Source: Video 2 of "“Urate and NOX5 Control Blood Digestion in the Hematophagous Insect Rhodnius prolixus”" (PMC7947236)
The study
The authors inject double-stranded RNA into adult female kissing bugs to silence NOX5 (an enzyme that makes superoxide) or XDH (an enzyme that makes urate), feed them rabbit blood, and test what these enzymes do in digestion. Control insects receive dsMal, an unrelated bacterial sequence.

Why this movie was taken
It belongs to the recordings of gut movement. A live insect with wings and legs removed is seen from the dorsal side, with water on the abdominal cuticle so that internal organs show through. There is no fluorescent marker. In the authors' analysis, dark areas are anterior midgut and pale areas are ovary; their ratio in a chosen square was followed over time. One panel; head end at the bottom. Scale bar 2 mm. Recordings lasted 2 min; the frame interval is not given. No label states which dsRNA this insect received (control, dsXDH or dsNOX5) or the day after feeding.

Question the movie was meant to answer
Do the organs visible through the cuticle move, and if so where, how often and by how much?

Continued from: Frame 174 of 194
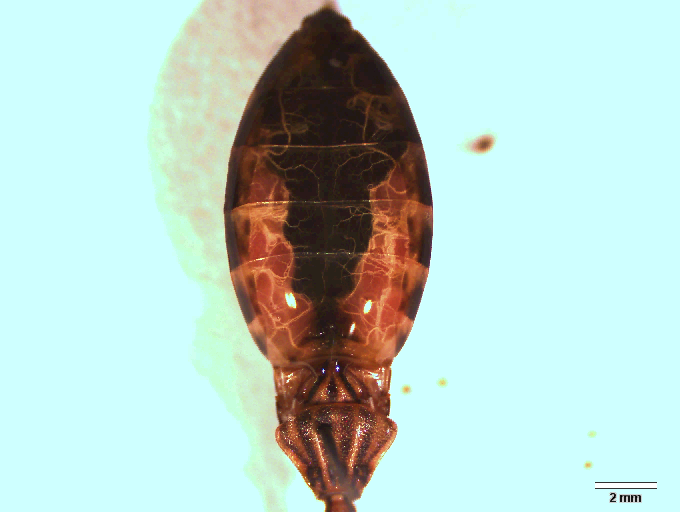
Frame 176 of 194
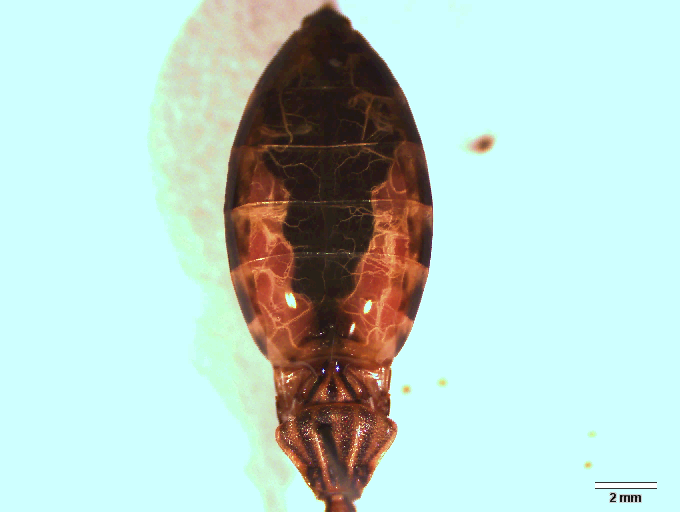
The contraction has left the junction and now grips the front of the reservoir, only two frames after it drew the junction in. On the more mobile side, the blood-filled shoulder is back near its resting place and the ovary's blunt corner has softened, while the opposite shoulder is still slightly drawn in. At the segment boundary just behind, pale tissue and the large trachea are pulled inward by nearly 0.2 mm, and the trachea changes from an arch to a straighter, oblique course. Relaxation is following the ring backward, as in earlier waves.

The wall also moves lengthwise. The tracheal loop that had slid headward past the segment boundary moves back to it and slightly beyond, while the boundary stays still, so the gut wall is moving beneath the cuticle. This repeats the headward and tailward slide of the previous wave. A contracting zone that has just passed would tug the wall behind it in this way, so local lengthwise shortening, probably by longitudinal muscle, travels with the ring. Tracheae farther back shift only slightly.

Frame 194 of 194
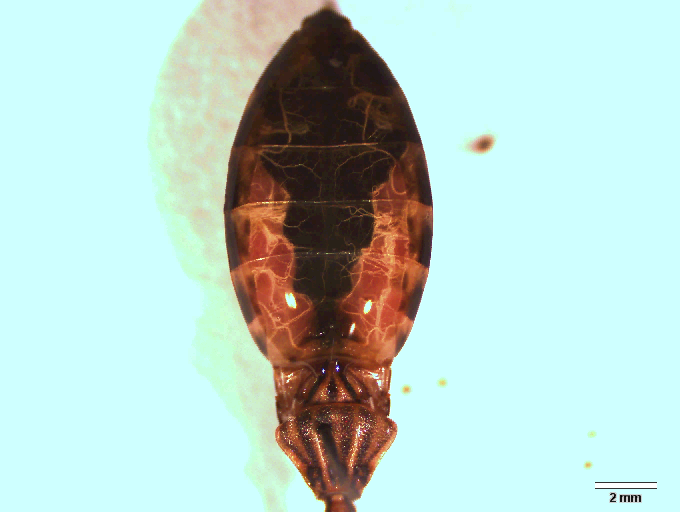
The anterior midgut finishes relaxing, rests, and by the last frame is well into a seventh backward-moving contraction. Within two or three frames the large trachea at the front of the reservoir returns from its oblique course to an arch. The opposite loop, which had slipped slightly tailward of its resting place, drifts back over about ten frames. This overshoot weakens simple elastic recoil and fits a contracting zone that moved on and dragged the wall after it.

The gut-ovary border then stays nearly still until the neck pales about seven frames before the end. The sac's front end follows a few frames later, and by the last frame ovary juts inward farther back, tracheae bunch there, and the gut just in front is reopening. This wave reaches the sac about 24 frames after the previous one, but the recording ends before it can reach the junction.

The movie thus shows seven contractions of similar strength, the last cut off, or between three and four per minute if it spans 2 min. Repeated full recovery favours mixing over emptying; without the dsRNA identity, neither NOX5 nor XDH can be linked to this rate.

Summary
The anterior midgut is a muscular sac that stores the blood meal between two ovaries. It works in brief contractions separated by rest. Each wave appears in the neck behind the thorax or at the front end of the sac, narrows successive stretches backward between the ovaries, reaches the junction with the broad reservoir in about six frames, and fades about 1.3 mm behind the next segment boundary some two to three frames later. Tightening behind and release in front fit circular muscle activated in sequence, with the ovaries filling the space.

Seven contractions of similar strength reach the sac near frames 19, 53, 74, 114, 143, 167 and 191 (the last is cut off by the end). If 194 frames span 2 min, these fall near 12, 33, 46, 70, 88, 103 and 118 s. Between waves the gut's width stays within about 2% of its starting value, so mixing is better supported than emptying, although internal flow was never visible. The narrow neck behind the thorax is resting anatomy: it has the same width throughout and only pales for a few frames around each onset. In this species crop waves are also thought to move hemolymph tailward [PMC4405368], which this movie cannot test.

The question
The movie answers it well for this one insect. The anterior midgut moves, and ovaries and tracheae move with it, while the segment boundaries stay still. Frames 19–28, 53–62, 74–83, 114–123, 143–152 and 167–176 show waves travelling from the sac's front end into the front of the reservoir. Intervals are 34, 21, 40, 29, 24 and 24 frames, or about 13–25 s and between three and four per minute if the recording lasts 2 min. The sac's front end loses about 0.5–0.6 mm of its 1.6 mm width (less, about 0.3 mm, in the sixth wave); farther back the gut loses about 0.2–0.4 mm of 2–3 mm. The ring travels about 0.6 mm per frame, near 1 mm/s. The dark reservoir may hide movement farther back. The study's two other recordings, whose treatment is also not stated here, differ widely: one shows a wave about every 15 frames, the other a pause of about 130 frames. With treatment unknown and one insect, no NOX5 or XDH effect can be inferred.

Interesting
1. The starting place varies while path, depth and speed barely do. Waves 2, 3, 5, 6 and 7 pale the neck three to four frames before the sac narrows; waves 1 and 4 begin at the sac's front end, with the neck paling at the same time or slightly later. This could mean a pacemaker region with more than one trigger point, or a nerve input that reaches different sites. The order is fairly certain, the mechanism a guess. Recording isolated midguts with and without nerve connections, while varying stretch, would test it.

2. The gut wall slides headward as the ring approaches and tailward once it has passed, by a few hundredths of a millimetre, past a still segment boundary (frames 121–125, 149–153, 173–178). A travelling zone of lengthwise shortening, probably longitudinal muscle, would do this; the sliding is fairly certain, its cause moderately so. Tracking wall markers in a dissected gut, with calcium imaging of both muscle layers, would test it.

3. In the front half of the sac one gut margin moves about twice as far as the other and reaches its peak about one frame later; farther back the two sides are nearly equal. A tilted ring or unequal ovarian packing could explain this. Comparing several insects, viewing from the ventral side, and removing the ovaries would test it.

